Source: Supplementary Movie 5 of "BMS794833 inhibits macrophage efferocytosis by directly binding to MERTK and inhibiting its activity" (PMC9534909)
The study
The authors study a small-molecule inhibitor of the receptor kinase MERTK and set up a live-imaging assay for efferocytosis, the engulfment of dying cells by macrophages, using human monocyte cell lines.

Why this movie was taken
It is part of setting up the assay; no inhibitor is mentioned. U-937 monocytes (50,000 per well) were treated with 100 nM PMA for 2 days to become macrophages. Jurkat cells, made nonviable with 50 µM cisplatin for 2 days, were stained with pHrodo-SE and added (200,000 per well). Other movies show viable Jurkat cells, stained Jurkat cells alone, or THP-1 macrophages. Single panel: bright field in grey, with pHrodo signal overlaid in orange. The dye is colourless at neutral pH and fluoresces at about pH 5–6. Nothing in the frames labels which cells are macrophages and which are Jurkat. Images were taken every 1 h for 24 h of coculture; the file has 26 frames, so the exact match of frames to hours is slightly unsure. No clock or scale bar is printed.

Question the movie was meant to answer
Does pHrodo signal change during coculture of U-937 macrophages with nonviable Jurkat cells, and if so when and where?

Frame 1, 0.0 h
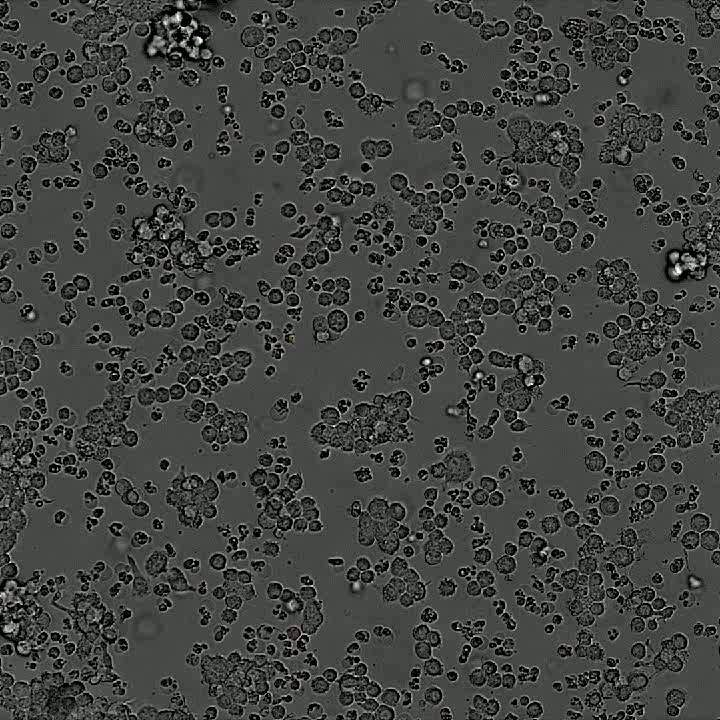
Two human cell populations share this dish: U-937 monocytes that PMA, a protein kinase C activator, has pushed toward an adherent, growth-arrested, macrophage-like state, as phorbol esters do to most cells of this line in other work [PMC3191470], and Jurkat T cells killed with cisplatin, whose DNA crosslinks typically trigger apoptosis. Neither is labelled by type, but the larger, round, granular cells, often clustered and some bearing thin processes, are probably the macrophages, because U-937 cells given particles instead of corpses look the same. The smaller, dark, lobed bodies, roughly half as wide, match the killed Jurkat cells filmed alone in this study.

In other work, macrophages recognise phosphatidylserine on dying cells, directly or through bridging molecules such as Gas6 and protein S that engage MERTK [PMC5686386], then wrap the corpse in an actin-driven cup. The resulting phagosome acidifies through its V-ATPase and by fusing with lysosomes [PMC9184625]. Because pHrodo is attached to the corpses and brightens only in acid, it should report delivery into acidic phagosomes rather than mere contact.

At the start, almost no corpse has reached such a compartment: apart from a barely detectable speck or two, the field lacks pHrodo signal. Some small bodies already touch larger cells, but wide gaps remain between cells and corpses are still fairly sparse, so limited encounter could account for part of the silence. Prey that is present is at near-neutral pH, either outside the macrophages or too newly engulfed to have acidified.

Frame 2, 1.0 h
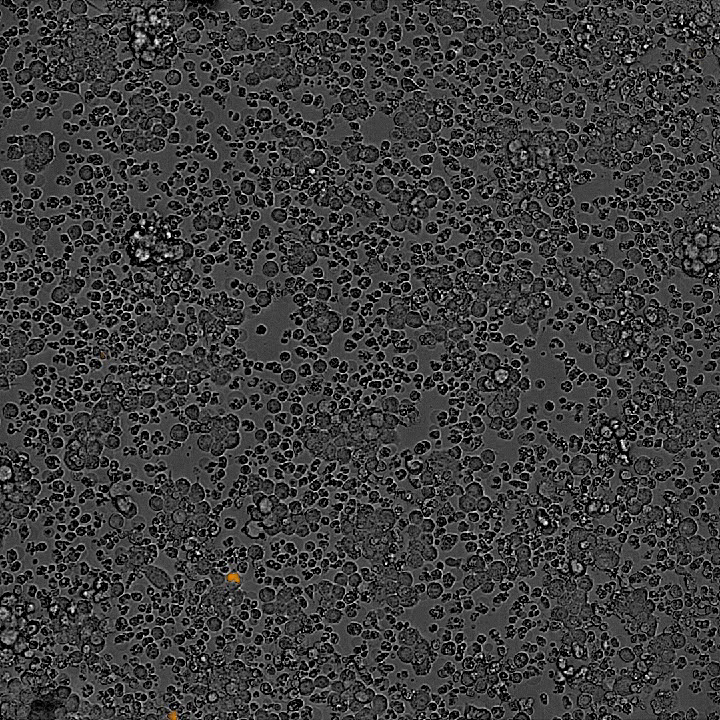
Jurkat corpses have piled onto the macrophages: small, dark, lobed bodies now fill most of the gaps that were open an hour ago, crowding around the larger granular cells, many of whose clusters remain recognisable. Killed cells cannot multiply this fast, so they most probably sank from the medium. Killed Jurkat cells filmed alone support this, since they also start sparse and crowd the dish over their first two hours.

Despite this contact, acidification is still rare. Strong pHrodo signal marks only two spots, one about the size of a single corpse at the edge of a larger-cell cluster, plus a few faint specks. Early phagosomes that have acidified would best explain the bright spots, because stained corpses kept without macrophages show no signal over the same period. Bright field still cannot show whether these particular bodies are inside macrophages. Hundreds of touching corpses stay dark, so contact alone does not switch on the dye; recognition, engulfment or phagosome acidification probably still limits the signal. In other macrophages a phagosome can reach about pH 5.5 within minutes of engulfment [PMC9184625], so the earlier steps are the likelier delay.

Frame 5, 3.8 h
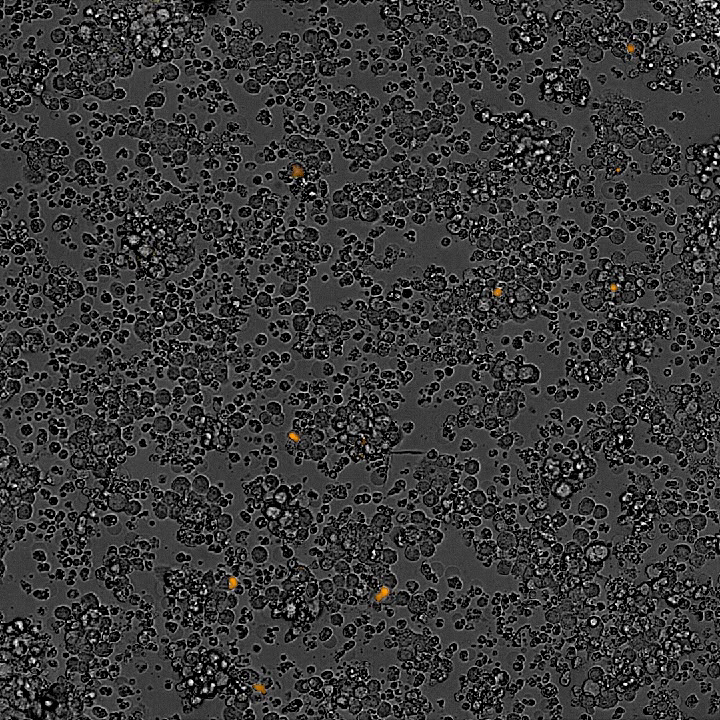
Corpses and larger cells are gathering into clumps, and acidification is rising slowly, one site at a time. Bodies that were spread fairly evenly at 1.0 h now sit in thicker, more refractile clusters with wider clear lanes between them. Macrophage adhesion probably drives this: killed Jurkat cells alone stay spread out, whereas U-937 cells clump just as strongly with viable Jurkat cells, without any pHrodo signal. Gathering therefore need not mean that macrophages have recognised corpses as dead, although tethering of corpses may add to it here.

Strong pHrodo sites rise from two to about eight or nine, mostly at cluster edges, with a few inside clusters. The early site at a cluster edge stays lit almost in place, and two that appear later also persist, as expected for corpses held in acidified phagosomes of adherent cells; corpses alone do not acidify by themselves in this assay. The site at the field's lower border is lost, perhaps by moving out of view. Most corpses remain dark even within clumps, so gathering runs well ahead of acidification.

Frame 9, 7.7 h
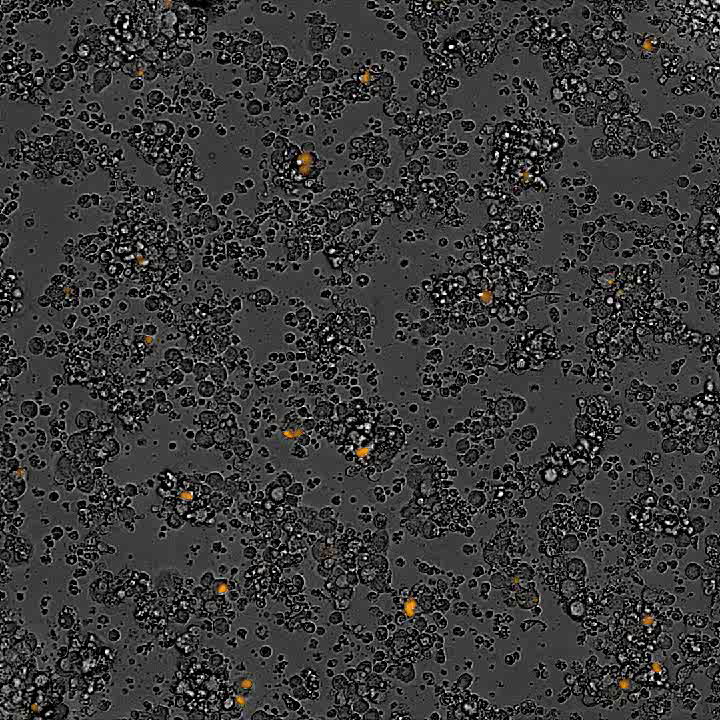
Acidification is spreading to more macrophage-corpse clusters and, at some sites, building up. Strong pHrodo sites rise from about nine to roughly fourteen, with about a dozen dimmer ones, and new sites now light up within clusters as well as at their edges. One faint speck inside a cluster became bright within about an hour and stayed lit, a step that fits a phagosome acidifying around an engulfed corpse.

Several older sites enlarge or become multi-lobed, probably because one macrophage takes in further corpses or fragments, or a phagosome divides. Lit sites shift by different distances and directions, which favours cargo carried by moving cells or clusters over settled corpses acidifying alone, though it does not prove uptake. One early bright site has dimmed, perhaps through cargo breakdown or a focus change.

Clumps are tightening and the lanes between them widen, leaving fewer single corpses. Most clumped corpses are still dark, so this clearing reflects gathering more than confirmed engulfment.

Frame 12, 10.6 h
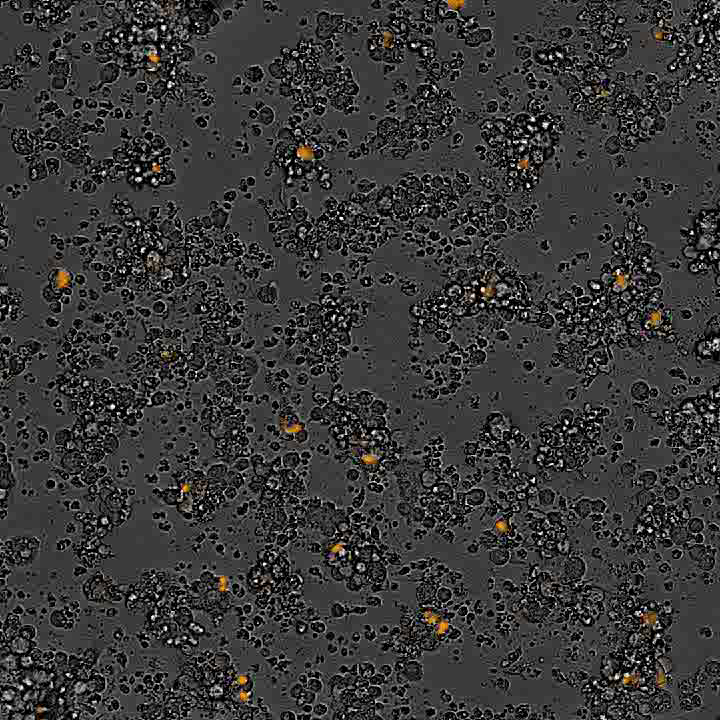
Acidification is still recruiting new sites, but modestly: strong pHrodo sites rise from about fourteen to nearly twenty, mainly because corpse material that was faint or dark becomes bright. One site inside a central cluster went from a trace to bright within an hour. Another, on a small cell group toward the left edge, brightened over about three hours, so acid delivery probably proceeds at different rates, or repeated uptake adds cargo to one cell.

Established cargo is also being rearranged. One compact site became lobed, then separated into two adjacent spots while moving with its clump, probably through phagosome division or splitting of a corpse, although two overlapping phagosomes could simply have moved apart. Several older sites dim or look patchier, consistent with degradation, dispersal or focus change.

Clumps keep compacting and open lanes widen, yet most clumped corpses remain dark. Gathering therefore still outpaces acidification.

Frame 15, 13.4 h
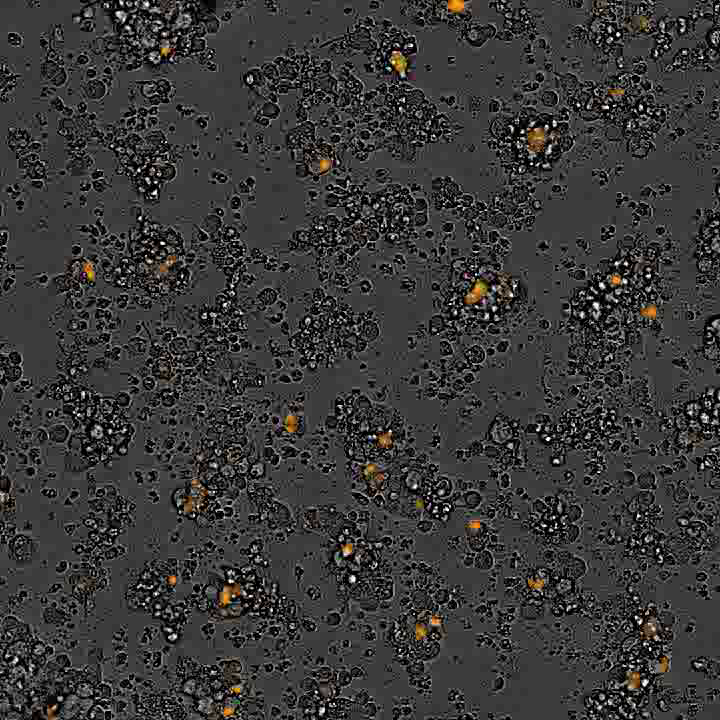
Acidification is now building up inside compacting macrophage-corpse clusters as well as starting at new sites: strong pHrodo sites rise from nearly twenty to about twenty-five. Right of centre, a patchy signal grows into a large bright body as its cluster rounds up. In a cluster further up and right, the signal broadens mostly within the last hour. Further corpse uptake, merging of acidic phagosomes or several loaded cells drawn together could each explain this. Low in the left half, a lit site and a neighbouring clump come together, and its signal then enlarges, which favours packing as one contributor.

Several corpse sites that were dark or faint at 10.6 h light up by 12.5 h and stay lit, so recruitment continues. Loss continues too: a small site in an upper-left cluster fades over one to two hours, and another in the centre becomes patchier, probably through degradation, dispersal or focus change. Total signal thus reflects gain minus loss, while most clumped corpses remain dark.

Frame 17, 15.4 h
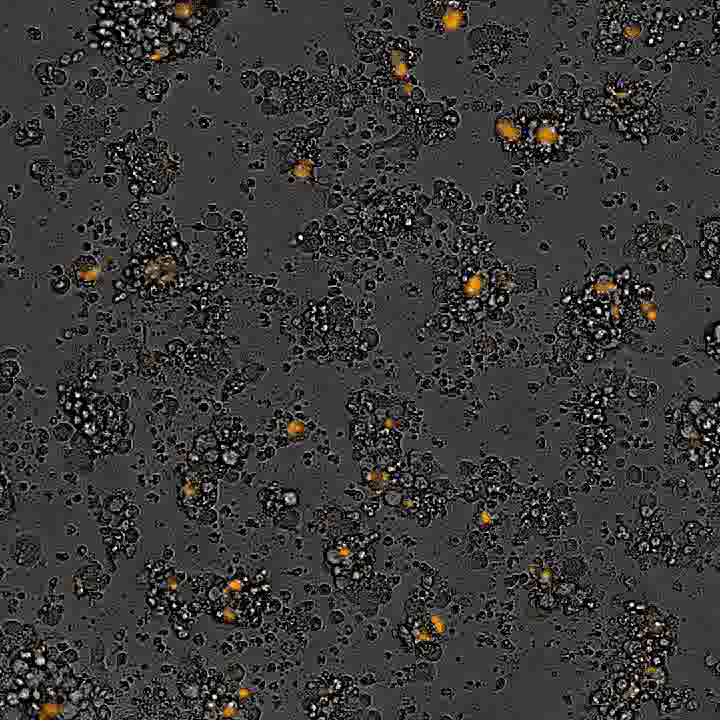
Acidified cargo is now building up mostly within macrophage-corpse clusters that were already lit: strong pHrodo sites rise only from about twenty-five to a little under thirty, but the total lit area grows by about a fifth, and only about two sites appear well away from earlier signal. In the compact upper-right cluster, a second large acidic body appears beside the first by 14.4 h and persists. The first keeps its size, so simple division is unlikely; fast acidification of a large load, or a loaded cell moving in or into focus, fits better. The lower-left corner cluster gains more steadily, its signal enlarging over both hours, as expected from repeated uptake or packing.

Elsewhere cargo is rearranged. The large signal low in the left half resolves into two spots in the last hour, and one near the top stretches and gains a small separate spot, probably through phagosome division or loaded cells moving apart.

Two bright sites in the lower-right cluster largely fade by 15.4 h, consistent with degradation, dispersal or focus change. A left-hand cluster's signal becomes diffuse without a net loss, so its cargo is more likely spread out or out of focus than degraded. Most clumped corpses remain dark.

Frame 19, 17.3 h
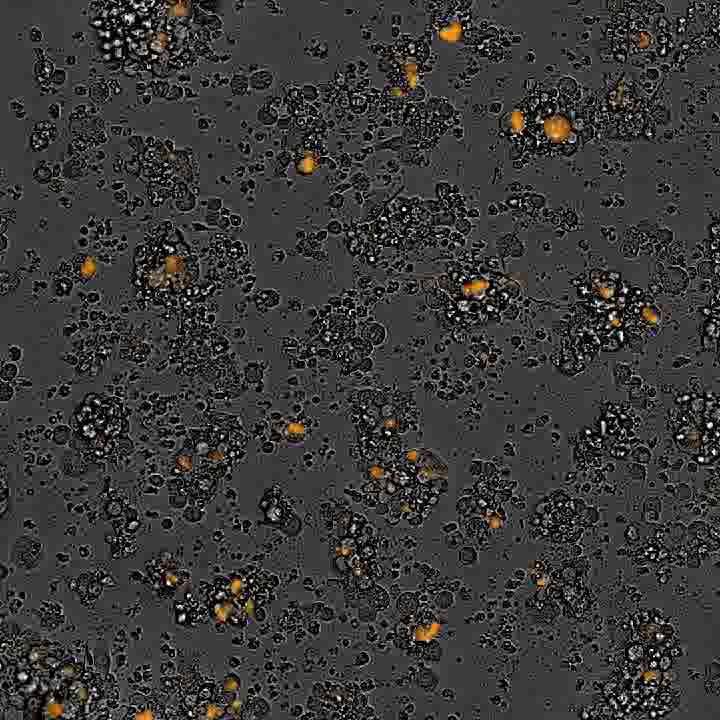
Acidification is still spreading inside macrophage-corpse clusters, taking strong pHrodo sites to about thirty and enlarging the total lit area by a little over a fifth. In the central cluster a new spot lights up by 16.3 h and persists. Low in the left half, the cluster that held two spots now holds three, as expected from further uptake, though splitting cargo could contribute.

In the compact upper-right cluster, little changes until the last hour, when one acidic body becomes larger and rounder while its neighbour narrows. Corpse-filled phagosomes packing together could explain this, as could several loaded cells overlapping, because the body is now wider than a typical single macrophage.

The left-hand cluster I described as diffuse brightens abruptly by 16.3 h, nearly tripling its signal to more than it held at any earlier time, then holds steady. Recovery of focus alone would not need to exceed the earlier level, so newly acidified cargo or loaded cells turning into view probably contribute. One faded lower-right site partly returns, which favours movement or focus change over degradation there. Another left-hand cluster has rounded up tightly yet stays dark: compaction alone does not acidify corpses.

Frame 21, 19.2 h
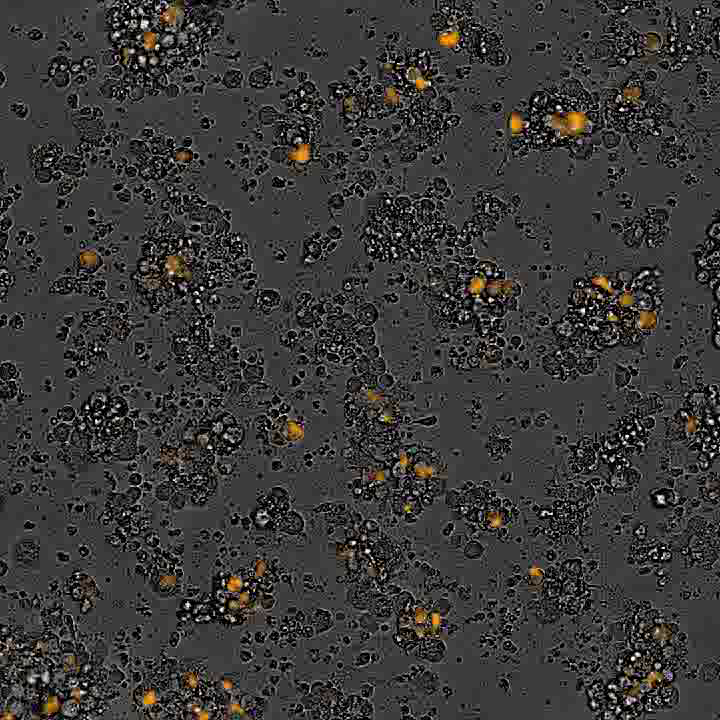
Acidified corpse material is increasing in many macrophage-corpse clusters at once while it is redistributed inside others. Strong pHrodo sites rise from about thirty to nearly forty and total lit area by about a fifth; a lower-border cluster moving into view and splitting account for only part of this. The cluster at the right of the field gains steadily over both hours, from two or three lit spots to about four, probably as more of its cells carry acidified corpses.

In the compact upper-right cluster, the large rounded acidic body broadens by 18.2 h and then shows a bright part beside a dimmer one. This favours overlapping loaded cells or phagosomes shifting past each other over phagosomes fusing. A crescent of signal in a lower-centre cluster opens into a ring, then becomes two spots, as if cargo divides or cells rearrange, but the colour is stored in blocks almost as wide as a cell, so outlines this small are weak evidence.

Other gains include a second patch beside the bright site right of centre, persisting though dimmer, and a faint upper-centre site visible from 18.2 h. The lone left-hand site dims.

The dark, rounded left-hand cluster has loosened while an upper-central one packs more tightly, still without signal: packing is reversible and separable from acidification.

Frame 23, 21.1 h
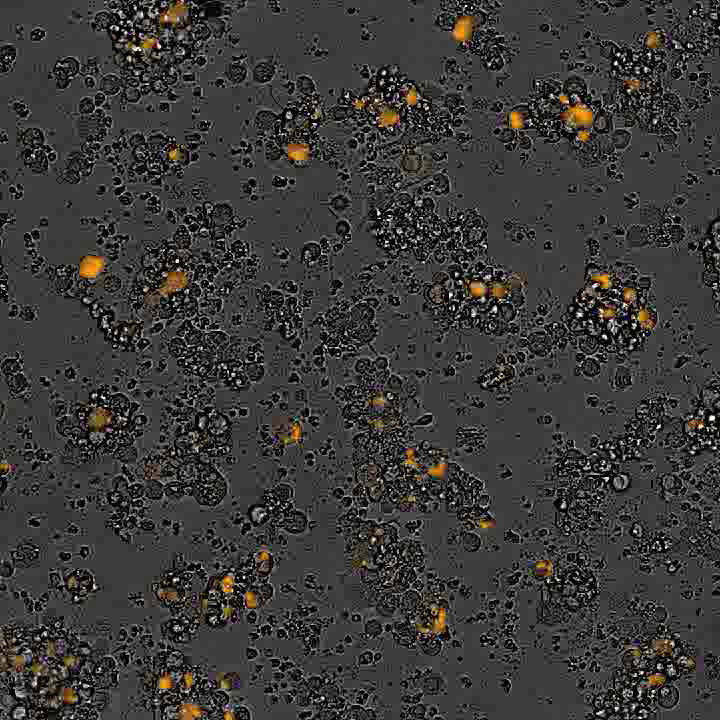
Acidified cargo is still accumulating: the number of strong pHrodo sites holds near forty, but the total lit area grows by almost a quarter, so existing clusters are becoming more heavily loaded. The cluster at the right of the field shows this best, ending with four bright patches. A left-hand cluster without clear signal at 19.2 h gains a trace by 20.2 h and a distinct central patch by 21.1 h. That fits phagosomes acidifying in late-feeding macrophages, though loaded cells could have moved into focus. Near the upper-right corner, a faint ring-like site becomes a compact bright spot.

The lone left-hand site, dim at 19.2 h, reappears by 20.2 h as a large, bright, cell-sized body carrying about twice its highest earlier signal, and stays so. Simple recovery from a focus or pH change would not need to exceed the earlier level, so further uptake, merging of cargo or a second loaded cell arriving at the same place probably contributes; hourly images cannot separate these.

In the compact upper-right cluster, small spots now flank the large acidic body, probably smaller phagosomes or neighbouring loaded cells. The two lower-centre spots rejoin into one irregular patch, which weakens my division explanation and favours shifting cells or phagosomes. The dark upper-central cluster loosens, still without signal.

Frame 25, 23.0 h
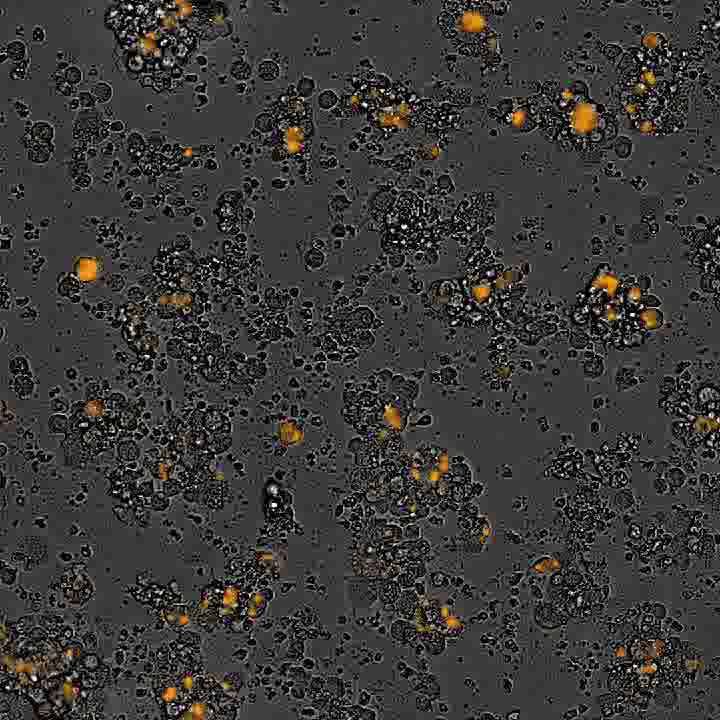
Acidified corpse material is still accumulating across many macrophage-corpse clusters while dimming in a few: strong pHrodo sites rise from about forty to the mid-forties and total lit area by a further eighth. The clearest gain is in the cluster near the upper-right corner, where two lit sites become at least four over both hours as the group draws together. The clusters at the right, low in the left half and in the lower-left corner also gain signal. New sites in several places favour further phagosomes acidifying over one cargo splitting, though loaded cells could have turned into focus. A faint ring-like site in the upper centre persists, then becomes a small brighter patch by 23.0 h.

In the compact upper-right cluster, the large acidic body looks uneven at 22.1 h, then large and rounded again, with its lower flanking spot gone. Reversible packing of loaded cells or phagosomes explains this better than lasting fusion. Signal in a left-hand cluster shrinks and dims over both hours, perhaps through cargo breakdown or focus change.

The upper-central cluster remains dark after many hours of crowding, so corpse density still does not predict acidification.

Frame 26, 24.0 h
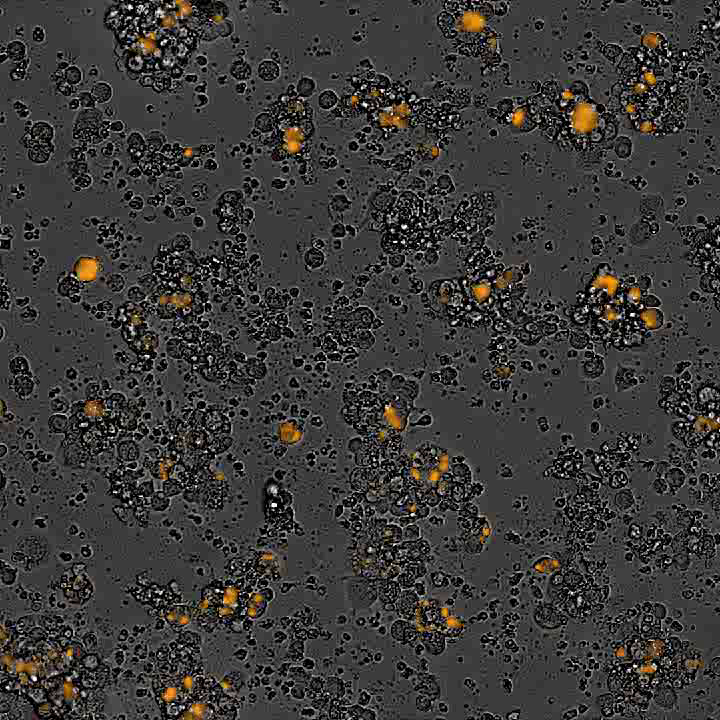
The macrophage-corpse clusters show no real change, because this is the 23.0 h image repeated: acidic cargo and even loose corpses keep exactly the same places, whereas every earlier hour brought extensive rearrangement. The file holds one more frame than a 24 h series at hourly intervals needs, so the previous image is probably the true end point. The repeat cannot show that uptake has stopped, and the slight sharpening of faint spots comes from compression.

Across the movie, pHrodo signal rises from almost none to about forty-five strong sites, nearly all in or beside clusters of larger cells, with gains, fading and recovery along the way and no plateau before the end. That pattern fits macrophages progressively delivering dead Jurkat cells into acidic phagosomes. Most corpses remain dark, so delivery stays patchy. The study's controls support this reading: stained killed Jurkat cells alone, and viable Jurkat cells with U-937 macrophages, show no signal over the same 24 h. The signal therefore needs both macrophages and dead prey, although bright field still cannot place any single corpse inside a particular cell.

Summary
PMA-treated U-937 cells meet cisplatin-killed Jurkat corpses whose pHrodo label brightens only in acid. In other work, macrophages recognise phosphatidylserine on a corpse, partly through Gas6, protein S and MERTK [PMC5686386], engulf it and acidify the phagosome, so signal should report delivery beyond contact. At 0.0 h the field is almost dark. By 1.0 h corpses crowd the larger cells by settling, yet only two sites are bright. From about 3.8 h, cells and corpses gather into clumps and clear lanes open between them; U-937 cells clump similarly with viable Jurkat cells, so gathering is not by itself recognition of dead prey. Strong sites rise to about eight or nine at 3.8 h, fifteen at 7.7 h, twenty-five by 13.4 h, nearly forty by 19.2 h and forty-five by 23.0 h. Early gains are mostly new sites; later, acidic cargo also enlarges, rejoins, dims and brightens again within clusters, so total lit area roughly doubles between 15.4 h and 23.0 h. The last frame repeats that image. Many corpses stay dark throughout, so recognition, engulfment or acidification, rather than contact, probably limits delivery.

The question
Yes: pHrodo signal increases during coculture. It is nearly absent at 0.0 h, sparse at 1.0 h, clearly present by 7.7 h, widespread by 15.4 h and still rising at the last independent image, without a plateau. It appears as discrete spots, nearly all within or beside clusters of larger, probably macrophage, cells, while scattered loose corpses stay mostly dark. The controls sharpen this: stained killed Jurkat cells alone, and viable Jurkat cells with U-937 macrophages, show no detectable signal in 24 h. The signal thus depends on macrophages and dead prey together, and spontaneous acidification of corpses is unlikely. What stays open is the cellular level: without cell-type labels or depth, the movie cannot prove that any given corpse is inside a macrophage. pHrodo alone also cannot separate more uptake from stronger acidification [PMC11024195]. Site counts depend on the brightness cutoff; the continued rise in lit area does not rest on counting.

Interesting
Corpse delivery looks limited before acidification. U-937 cells given pHrodo particles light up across most clusters within about 8 h, whereas here only about 2% of the field is lit at 23.0 h, and THP-1 macrophages given the same kind of corpses light about four times as much. So U-937 cells can acidify cargo, and recognition or engulfment of corpses is the likelier bottleneck. This agrees with weaker bead uptake by U-937 than THP-1 macrophages in other work [PMC9677084]. One field per condition, and different dye loads on particles and corpses, keep this tentative; a two-colour corpse label with MERTK staining would test it.

Some crowded clusters never light. The upper-central cluster packs and loosens yet stays dark to the end, while neighbours brighten. Because nearly all U-937 clusters light with particles, a general failure to acidify is unlikely; this cluster may lack efferocytic receptors or hold mostly corpses. The difference is clear, its cause uncertain; a macrophage membrane dye would separate these.

Some acidic bodies grow far larger than one corpse. The one in the compact upper-right cluster ends about one and a half macrophage diameters wide, so several loaded cells or out-of-focus glow are likelier there than one phagosome. The lone left-hand body is nearer the size of one large macrophage. It dims by 19.2 h, then reaches about twice its earlier peak by 20.2 h, a jump that hourly imaging cannot resolve into new uptake, a second cell or focus. Z-stacks every few minutes, with a pH-insensitive corpse dye and bafilomycin, would distinguish them.

